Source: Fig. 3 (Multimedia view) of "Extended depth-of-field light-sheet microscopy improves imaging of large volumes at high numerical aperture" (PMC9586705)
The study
The authors add a layered phase mask to the detection path of a high-numerical-aperture light-sheet microscope, stretching its depth of field to match the thickness of the light sheet (ExD-SPIM). They test it in simulations, on beads and in living zebrafish larvae.

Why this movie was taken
It is a test on a fast, large living sample. A 5-day-old larva, Tg(elavl3:H2b-GCaMP6s), carries a calcium sensor targeted to neuronal nuclei (brighter when calcium rises). Activity is spontaneous. Volumes of 25 optical sections spanning 200 µm in depth were recorded at 5.64 per second. Left: maximum-intensity projection along the dorsoventral axis. Right: the same data as a rotating projection, with the angle printed on top (0 to about 719°, two turns), so shape changes there include the rotation. Colour appears to show intensity, dark purple to yellow; no colour scale is given. The printed clock runs from 00:00 to 05:36 (min:s). Scale bar 100 µm.

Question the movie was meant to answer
Where and when does calcium signal change across the larval brain, and can single cells be followed?

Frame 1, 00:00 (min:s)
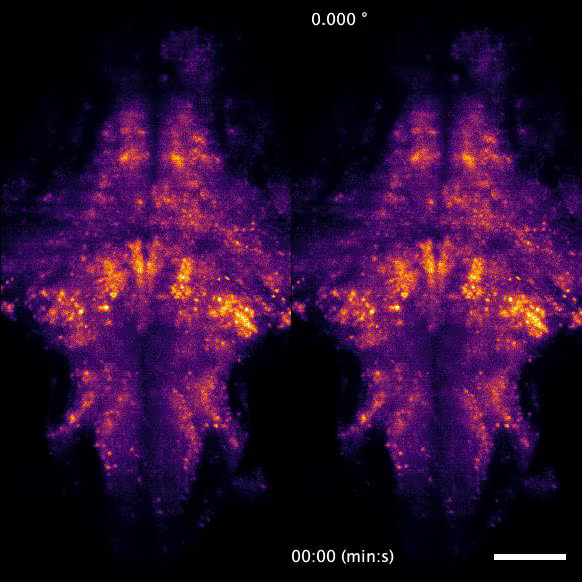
This is the brain of a 5-day-old zebrafish larva, with forebrain at the top, midbrain across the broad middle and hindbrain tapering toward the spinal cord. Neurons that fire admit calcium through voltage-gated channels; some reaches the nucleus brightens H2b-GCaMP6s. Tethering the sensor to histones removes the haze of neurites, so each neuron can appear as a separate spot, but in other work nuclear signals rise and decay over seconds, blurring individual spikes. With no stimulus given, the recording asks which populations become active on their own, whether they do so together, and whether single neurons can be followed at 5.64 volumes per second.

At the start, sensor signal is uneven but roughly bilateral. Paired forebrain patches are moderately bright, while the strongest signal lies in groups beside the midline and farther lateral around the midbrain–hindbrain region, probably caudal tectum and cerebellum. The lateral group is brighter on one side, and some nuclei there stand out individually. Hindbrain neurons form dimmer paired columns flanking a dark midline, probably the ventricle. One frame cannot separate active neurons from cells with more sensor or higher resting calcium, and the projection stacks cells from different depths; changes over time must decide.

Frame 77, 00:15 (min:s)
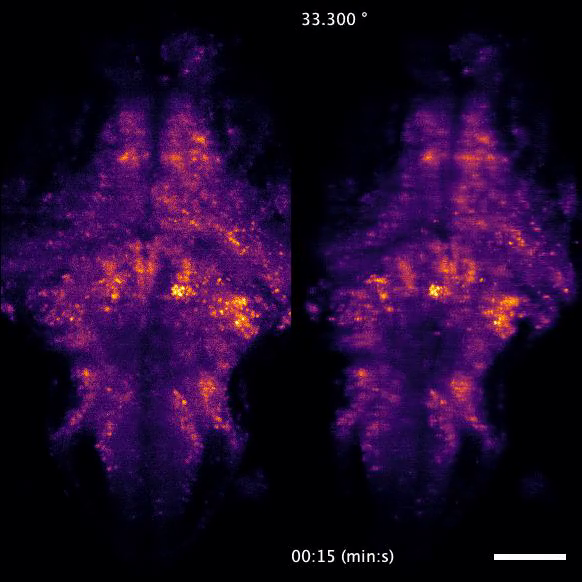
Activity is becoming more selective: a small group of neurons beside the midline, near the midbrain–hindbrain boundary, raises its calcium while most of the brain declines. In the fixed dorsal view this cluster, only about 20 µm across, brightens mainly after 10 s and is the strongest signal by 15 s, with no matching rise on the other side. Its neurons are probably firing together, through mutual excitation or shared input; in other work, compact tectal assemblies do this spontaneously, but whether this cluster is tectal or cerebellar is uncertain.

The midline groups and the dimmer of the two lateral groups fade over seconds, as do many hindbrain nuclei. The brighter lateral group persists, but different nuclei within it now dominate, and one hindbrain patch on that side stands out. Such unequal changes support real calcium dynamics over fixed sensor differences. The broad decline could be recovery from a response to light onset, though bleaching may contribute.

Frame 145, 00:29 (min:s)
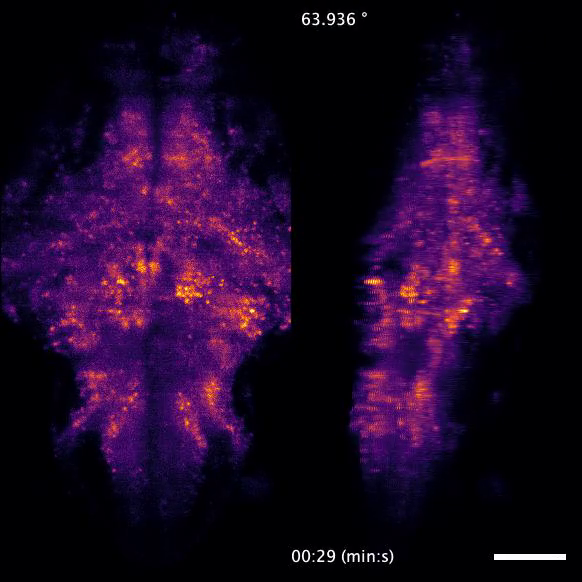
The larva probably makes a small movement, and hindbrain neurons become active with it. At about 00:23 the brain jumps sideways, toward the paramedian cluster's side, by about 3 µm at the forebrain and 6 µm at the hindbrain, and stays there; a tail movement could do this. The brain-wide decline then reverses. A group beside the midline just behind the midbrain–hindbrain boundary, on the side opposite the cluster, gains about half its signal over the next few seconds, with no matching rise across the midline. The jump is over within about a second, so this slow climb is probably calcium entry. Position and one-sidedness fit a rostral hindbrain circuit that activates on one side with turns (PMC4841782), but that identity is a guess. Hindbrain columns gain about 20% on both sides, fitting premotor drive or movement feedback.

The tight paramedian knot gives way to a wider patch of separate bright nuclei, so neighbouring neurons have probably been recruited. The persistent lateral group fades through about 27 s, then partly recovers. These recoveries weaken bleaching as the main cause of the earlier decline. Rotation separates some active groups in depth, but with sections about 8 µm apart, nuclei look stretched there.

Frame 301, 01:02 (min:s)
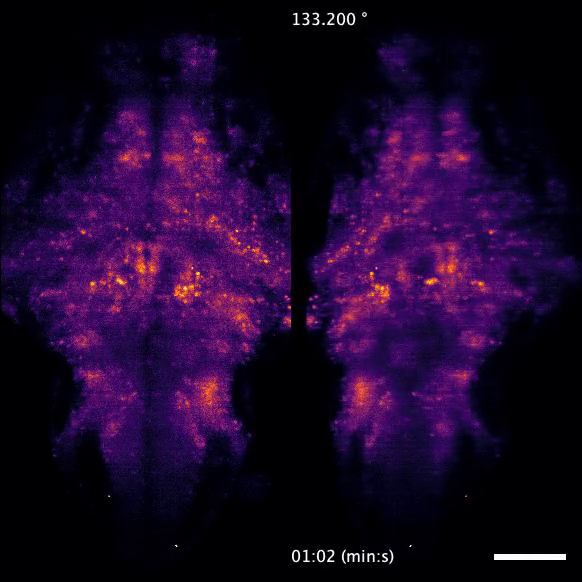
Activity is contracting from the broad bilateral state into a few small populations, more strongly on one side. The near-midline group opposite the paramedian cluster, recruited after the 00:23 shift, peaks around 00:32 and falls back by about 00:50. A second group joins in: lateral nuclei near the midbrain–hindbrain boundary, opposite the persistent lateral group, brighten around 35–40 s and fade by about 46 s. The persistent group stays active through this period, then weakens by 62 s. The two hindbrain columns decline together and almost equally, which fits shared input or feedback that wanes after the shift, while one lateral hindbrain patch on the paramedian cluster's side stays bright and makes the region look lopsided.

The paramedian neurons dim until about 46 s, then partly recover and again form a tight knot, while an oblique row of single nuclei in front of it stays visible. Renewed firing is needed to explain this recovery; slow nuclear decay alone would not brighten them. Near side view, the paramedian signal lies at one brain surface, probably dorsal, fitting tectum or cerebellum without distinguishing them.

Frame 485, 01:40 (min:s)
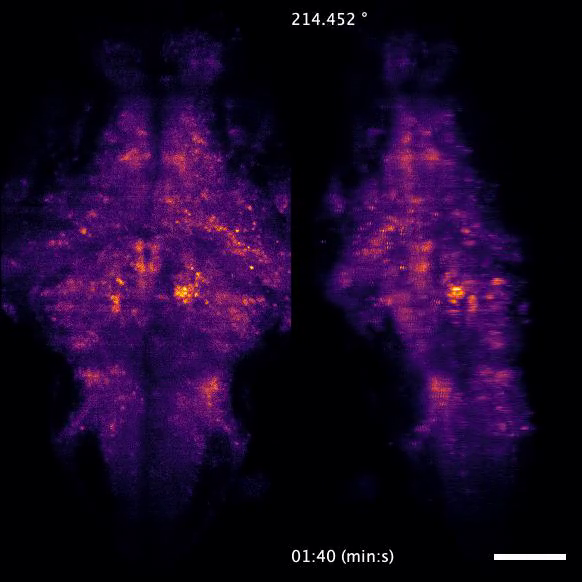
Activity now persists at population level while the contributing neurons change. The paramedian cluster holds its raised calcium and stays the strongest signal for nearly 40 s, longer than a single nuclear transient should take to decay, so repeated firing or sustained input is more likely than lingering sensor signal. Across the midline, the nuclei that were bright at 62 s fade or persist only weakly, and a small group just behind them lights up mainly after 94 s, suggesting a change of active cells rather than continuous firing. In the oblique row, different nuclei also dominate.

The lateral patch behind the row, on the cluster's side, rises and falls before dimming, and the bright hindbrain patch weakens modestly, reducing the asymmetry.

Rotation shifts the cluster past the steady midline pair, placing them roughly 100 µm apart in depth. If the cluster is dorsal, that pair is deep, making my initial tectal or cerebellar assignment of it unlikely.

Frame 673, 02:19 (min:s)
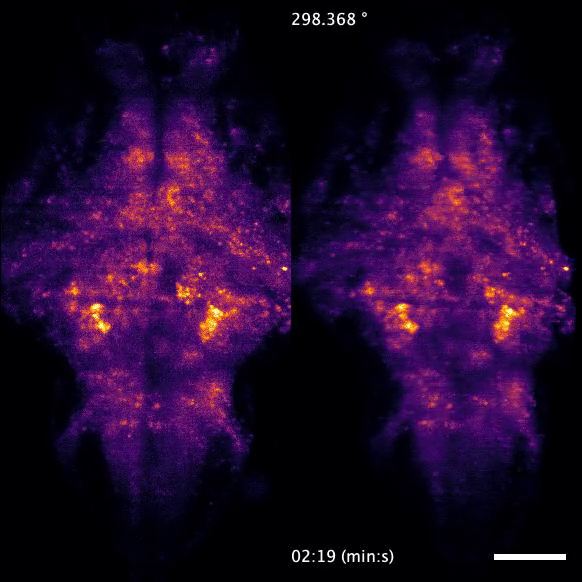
Two matching populations just behind the midbrain–hindbrain boundary, one on each side, begin to fire together and come to dominate the brain's activity. Both rise together from about 01:45 and then fluctuate in step, with joint peaks a few seconds apart from 01:47 to 02:03, a partial dip by 02:10, and a stronger return at 02:19. Repeated coincident peaks, with no lag resolvable at about half a second, suggest shared input or a commissural link. In other work, an anterior hindbrain circuit alternates between sides and biases turning (PMC4841782); this in-phase activity does not fit that pattern, so cerebellar or other rostral hindbrain neurons remain possible. Near side view, they lie deeper than the paramedian cluster.

The early peaks come without visible displacement, but at 02:19 the brain steps about 3 µm sideways, toward the paramedian cluster's side, probably with a small movement. Small hindbrain groups and a patch near the midline farther forward brighten with it. The paramedian cluster stays bright, dimming only slightly by 02:19, while the deep midline pair fades unevenly, so the pair's level was not a fixed difference in sensor. One isolated far-lateral nucleus stays bright from 02:06, showing that some single cells can be followed.

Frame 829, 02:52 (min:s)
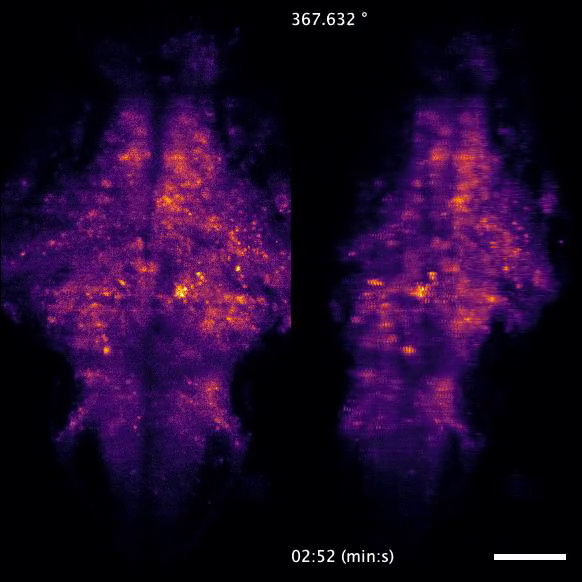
Activity moves from the paired rostral hindbrain groups to other populations, one of them one-sided, just after the small shift at 02:19. Both rostral groups lose their intense signal within about 6 s, giving way to wider, looser fields on each side. Within that change, the near-midline group opposite the paramedian cluster roughly doubles by 02:24 and fades by about 02:35, as it did after the 00:23 shift, again with no rise in its mirror position. Nuclei just in front of the paramedian cluster, across the midline from that group, brighten by about half. This pattern suggests circuits tied to movement direction, though cause and consequence cannot be separated.

The lateral field on the cluster's side stays raised through about 02:40, and neurons farther forward on that side brighten modestly around 02:32. That side of the brain already looks about 30% brighter through most of the recording so far, so uneven illumination or expression explains most of the sharp midline limit. The paired groups also flicker together weakly near 02:36 and 02:46. The paramedian cluster dips near 02:41 and is the strongest signal again at 02:52.

The isolated far-lateral nucleus is joined by neighbours until about 02:30, then fades. By 02:52 a spot about 10 µm wide, one or a few neurons, has lit up in the opposite hindbrain.

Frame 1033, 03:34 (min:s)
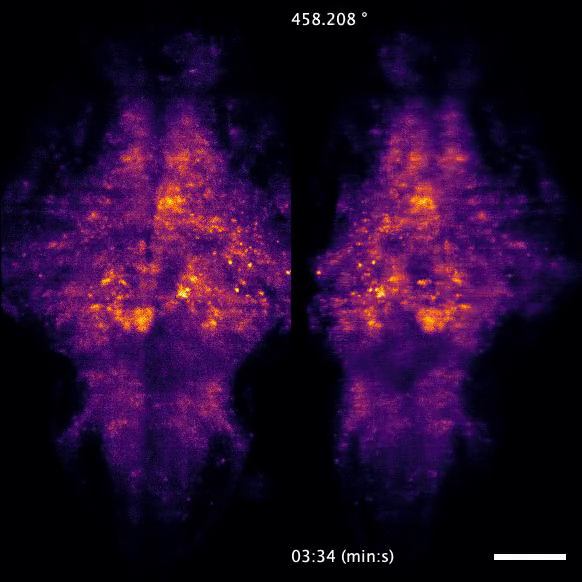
A small movement at 03:28 again recruits the near-midline rostral hindbrain group opposite the paramedian cluster. Before it, the paired lateral rostral groups rise together at about 02:55, 03:02 and 03:12, then fade by 03:20, with no comparable displacement. A compact knot opposite the cluster lights up by 03:27, just before the brain steps 2–3 µm sideways toward the cluster's side. The near-midline group behind that knot then more than doubles, forming a bright population about 50 µm wide by 03:34, while its mirror position barely changes. The same side responded after the two earlier shifts in this direction, at 00:23 and 02:19, which suggests that its activity depends on movement direction. A turning-related circuit activates on one side in this way in other work (PMC4841782), but no tail was recorded. Nuclei just in front of the cluster rise too, and both hindbrain columns gain about 25%, probably through premotor drive or feedback.

The paramedian cluster stays active throughout. A deeper group farther forward on its side, raised since about 02:47, brightens further with the shift. Scattered lateral nuclei on that side also brighten individually by 03:34, while the isolated opposite hindbrain spot fades soon after 02:52.

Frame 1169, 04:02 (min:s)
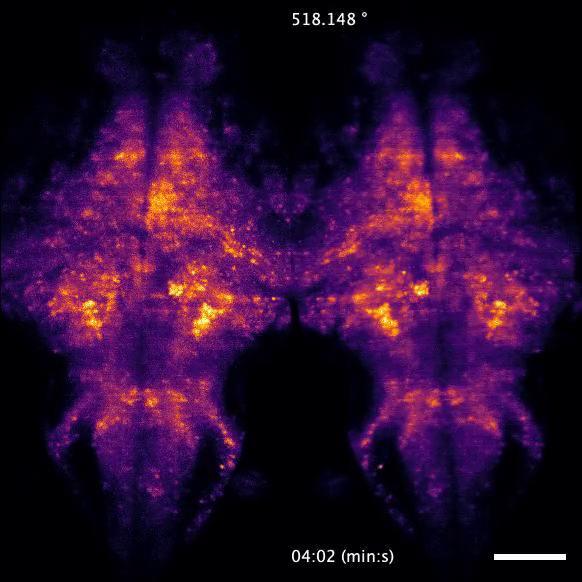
Synchronous activity on both sides returns, repeatedly. The near-midline group, bright at 03:34, fades within about 6 s, while the more lateral rostral hindbrain groups on both sides brighten together at 03:39. They dim by 03:44, peak again near 03:54, fade by 03:58 and are bright once more at 04:02. Three joint peaks support common drive or commissural coupling of these lateral groups, unlike the one-sided near-midline group. The unequal gaps suggest recurrent bouts rather than a fixed rhythm.

The hindbrain joins to different degrees. At 03:39, without clear displacement, the column opposite the paramedian cluster gains about 40% and the other much less; near 03:53 the gains are smaller. At 04:02 the brain jumps sideways, away from the cluster's side, by about 7 µm at the forebrain and 10 µm at the hindbrain. The rostral groups brighten within about half a second of the jump, and a band of caudal nuclei across the midline follows. This is probably an attempted movement with premotor activity, although displacement may bring some cells into view, and the slow sensor cannot order the spikes.

The paramedian cluster stays active between peaks, and the oblique row on its side strengthens from 03:49, so neither simply follows the paired bouts.

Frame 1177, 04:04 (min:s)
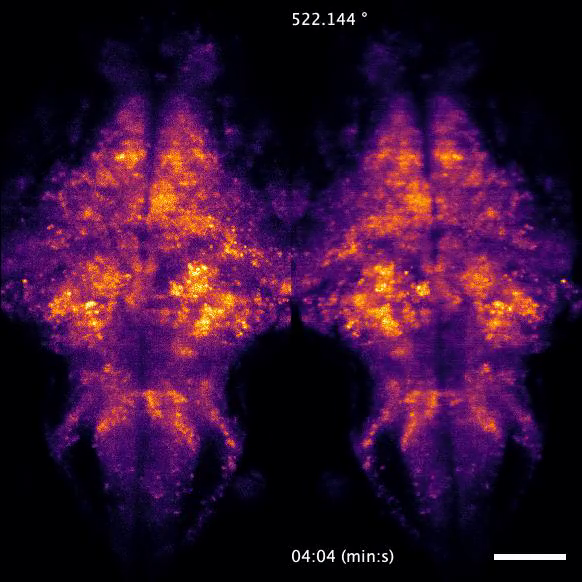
The event seen at 04:02 is still building, so that frame caught its rising phase rather than its peak. Within 2 s, a population about 30 µm lateral to the paramedian cluster and slightly forward of it brightens progressively to match the strongest signals, and a field at a similar level across the midline rises more weakly. The rostral hindbrain groups behind them stay bright and gain surrounding active nuclei. Paired recruitment spreading beyond the earlier active groups again favours common drive or commissural coupling, with a stronger response on the cluster's side; slow nuclear sensor kinetics prevent ordering the spikes.

In the caudal hindbrain, activity shifts from the transverse band into oblique columns, again stronger on the cluster's side, while one bright spot in the band fades. The brain outline barely moves, so these changes are probably calcium changes rather than lateral displacement. Premotor or arousal-related activity could explain such broad recruitment, but no behaviour is recorded. The paramedian cluster dims slightly, supporting its partial independence.

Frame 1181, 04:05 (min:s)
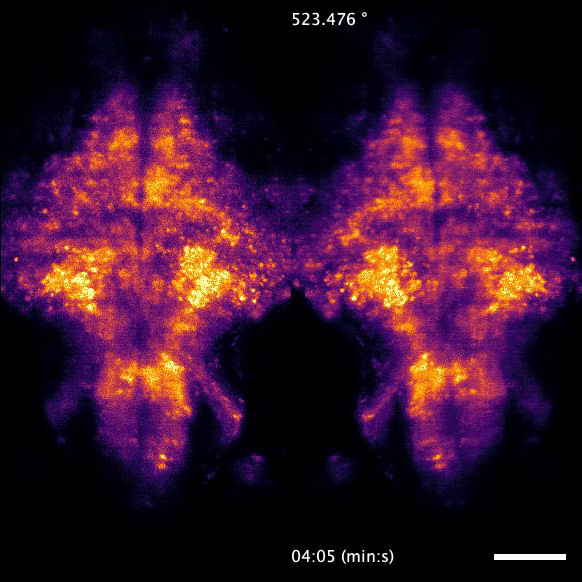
The larva is probably making a strong movement while its hindbrain is intensely active. Within about a second the whole brain moves forward, the rostral midline groups by about 20 µm and the hindbrain by 30–40 µm, so the head appears shortened. A neck or tail contraction that pitches the head would do this, far beyond the earlier sideways shift. Broad recruitment was already building at 04:02–04:04, which fits premotor drive; arousal or sensory feedback from the movement may also contribute.

Both rostral hindbrain populations merge into larger, brighter fields, and the caudal columns give way to a broad field across the midline, still stronger on the paramedian cluster's side. Paired brightening this strong is probably partly real calcium, but displacement brings different cells into the imaged depth. The same applies to the losses: the paramedian cluster, the lateral hindbrain margin opposite it, the anterior forebrain and the caudal end all fade or vanish, probably tissue leaving the volume rather than neurons falling silent.

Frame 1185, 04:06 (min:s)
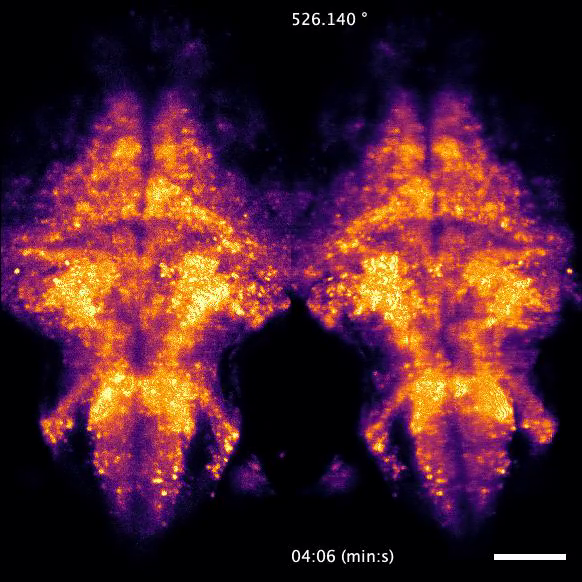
The head settles back after the movement while calcium keeps rising across most of the brain. Within about a second the hindbrain slides back by 20–25 µm and the rostral midline groups by about 10 µm. The paramedian cluster, lost lateral margin and caudal end all reappear, supporting displacement rather than silencing as the cause of their loss.

The hindbrain field opposite the cluster nearly catches up, turning the lopsided response into a strong bilateral one. Forebrain and midbrain neurons brighten more modestly. Because signal grows as tissue returns, real calcium entry probably contributes, with slow nuclear GCaMP6s lagging spikes fired during the movement; feedback or arousal may prolong it.

Individual nuclei light up in the caudal columns and at the tips of arms flanking the hindbrain. Those arms, which I called hindbrain margins, may instead be cranial sensory ganglia behind the ears, perhaps responding to the movement. A far-lateral bright nucleus remains traceable throughout.

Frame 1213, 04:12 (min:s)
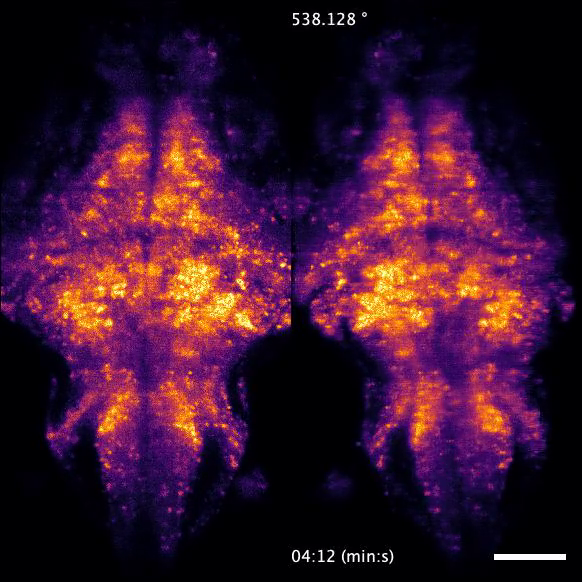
The brain is recovering from the movement-linked event, with calcium falling fastest in the caudal hindbrain. Most of the remaining backward slide, roughly 20 µm in the hindbrain, is over by about 04:08, yet signal keeps falling to 04:12, so displacement alone cannot explain the decline. Nuclear calcium clearance and slow sensor decay after reduced firing probably do. The broad field across the midline separates into two oblique columns as its medial part dims first; these columns may hold longer-firing neurons or simply cells with higher starting calcium.

The rostral hindbrain breaks into smaller groups and becomes lopsided again: the paramedian cluster's side outlasts the other, and small lateral knots there stay bright. The near-symmetry at 04:06 was therefore brief. Forebrain and midbrain groups remain active in patches, so recovery is regional.

The presumed cranial ganglia dim too, consistent with a transient movement response. The paramedian cluster loses its distinct outline by 04:08, but tissue shift prevents calling it silent.

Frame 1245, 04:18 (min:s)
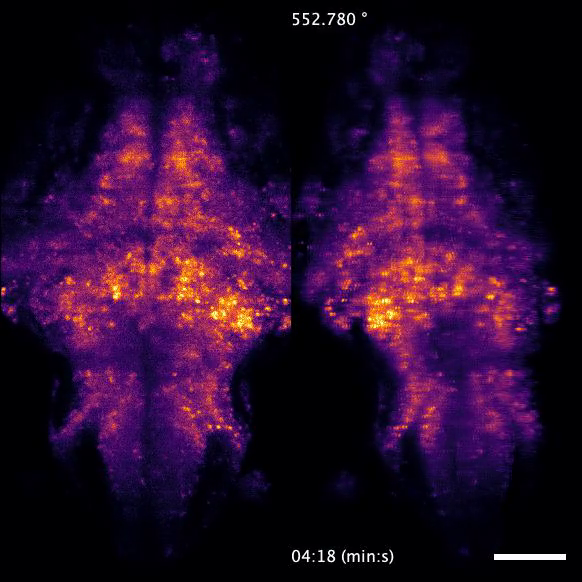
The brain is moving from a shared, movement-linked response back to sparse activity. Calcium falls smoothly over about 6 s while the brain outline holds nearly still, so this decline, unlike the earlier losses, is mostly real calcium decay. The pace fits a slow nuclear sensor after firing drops. The caudal hindbrain columns fade almost to background, including the bright cores that outlasted the midline cells, while forebrain and midbrain signal falls more gently.

The broad rostral hindbrain fields dissolve unevenly. The one on the paramedian cluster's side shrinks to a compact lateral knot, now the strongest signal, and opposite it only small groups near the midline stand out. That knot probably keeps firing, though higher peak calcium would also prolong its glow. The oblique row persists too.

Against the decline, a few nuclei at the far lateral edge opposite the cluster brighten by 04:18. They lie in front of the ear region, so they may be cranial sensory neurons, but too late to be a simple response to the movement.

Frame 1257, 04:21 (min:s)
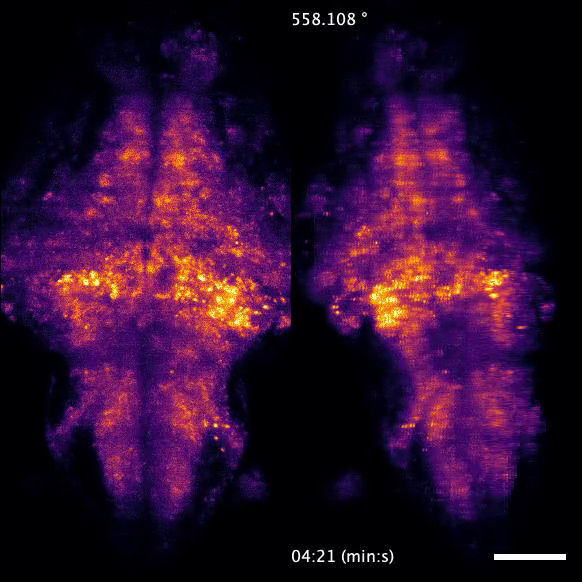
The return to sparse activity ends within 3 s as a new two-sided event begins, again without a given stimulus. Opposite the paramedian cluster, a row of lateral rostral hindbrain nuclei starts to brighten by about 04:20 and becomes intense by 04:21. Meanwhile the compact knot on the cluster's side expands forward and toward the midline. The two groups are not mirror images: one side was already active and the other joined late, so common drive is probably acting on populations in different states.

The caudal hindbrain columns brighten on both sides only in the last second or so, all the way to the caudal end, where signal more than doubles. This resembles the premotor-like recruitment at 04:02, but reaches farther back. The hindbrain also shifts sideways by about 5 µm and some distinct nuclei there give way to smoother signal, so a small head movement probably accompanies the onset and may have brought other cells into the imaged depth.

The far-lateral nuclei opposite the cluster fade, through calcium decay or by slipping out of view.

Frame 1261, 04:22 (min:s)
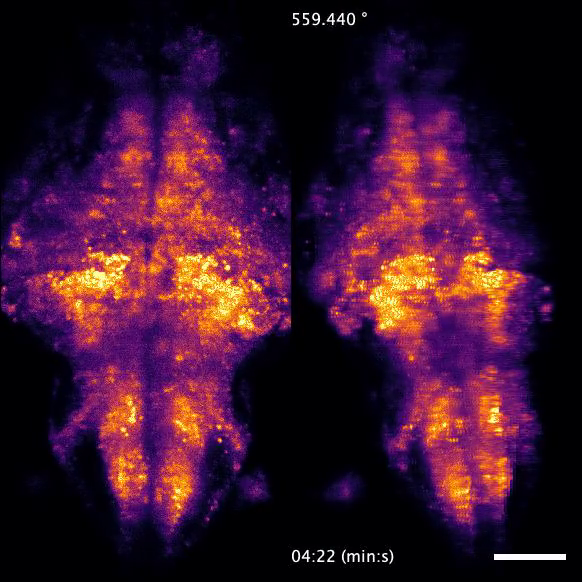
The new event has recruited the hindbrain strongly on both sides, turning faint caudal activity into intense paired columns within about a second. Each column contains a forward and a rear group with individually bright nuclei, probably premotor or reticulospinal neurons firing in a burst. The midline stays dark, unlike the crossing band seen at 04:02, so the event does not simply repeat that pattern.

In the rostral hindbrain, the late-joining group opposite the paramedian cluster spreads forward and medially, nearly matching the other side. Forebrain signal rises only about a tenth while rear caudal signal more than doubles, which favours drive focused on the hindbrain over general arousal.

A small movement probably accompanies this: the hindbrain, displaced about 5 µm sideways a moment earlier, returns to nearly the same place. Caudal nuclei regain sharpness, and far-lateral nuclei opposite the cluster reappear, so their earlier loss was probably displacement. Returning tissue may steepen the caudal rise, but signal stays high and keeps growing after the position has settled on both sides, so much of it is probably calcium entry.

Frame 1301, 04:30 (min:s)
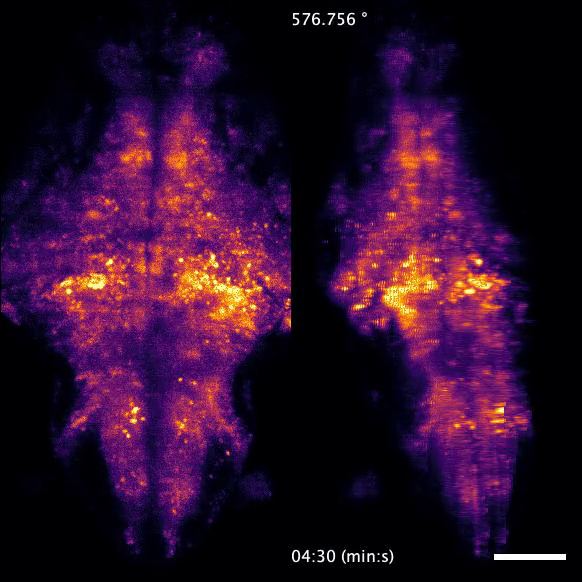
The hindbrain burst peaks and then decays within seconds, leaving a few neurons with raised calcium. The rear caudal groups are strongest around 04:23, have lost about half of their added signal by 04:27 and most of it by 04:30. Their half-time, nearly 4 s, matches the decay after the 04:06 event, so firing probably stopped early and nuclear calcium clearance sets the pace. The brain barely moves sideways or lengthwise in this interval, so displacement in the plane does not explain the drop, although far-lateral nuclei opposite the paramedian cluster also vanish. The forward caudal groups lose their diffuse signal more slowly, and several individual nuclei, more of them opposite the cluster, stay bright through 04:30. These probably fired more or longer, or hold more sensor. Some appear cut off at the edge of the imaged depth, so their brightness must be read cautiously.

The rostral hindbrain declines too. The late-joining group shrinks to a narrow row, while the cluster's side keeps a broader field that breaks into separate nuclei. This repeats the 04:12 recovery, suggesting lateralised persistent activity that outlasts shared bouts. Forebrain and midbrain fade only modestly, and the deep midline pair persists, again fitting a hindbrain-centred event.

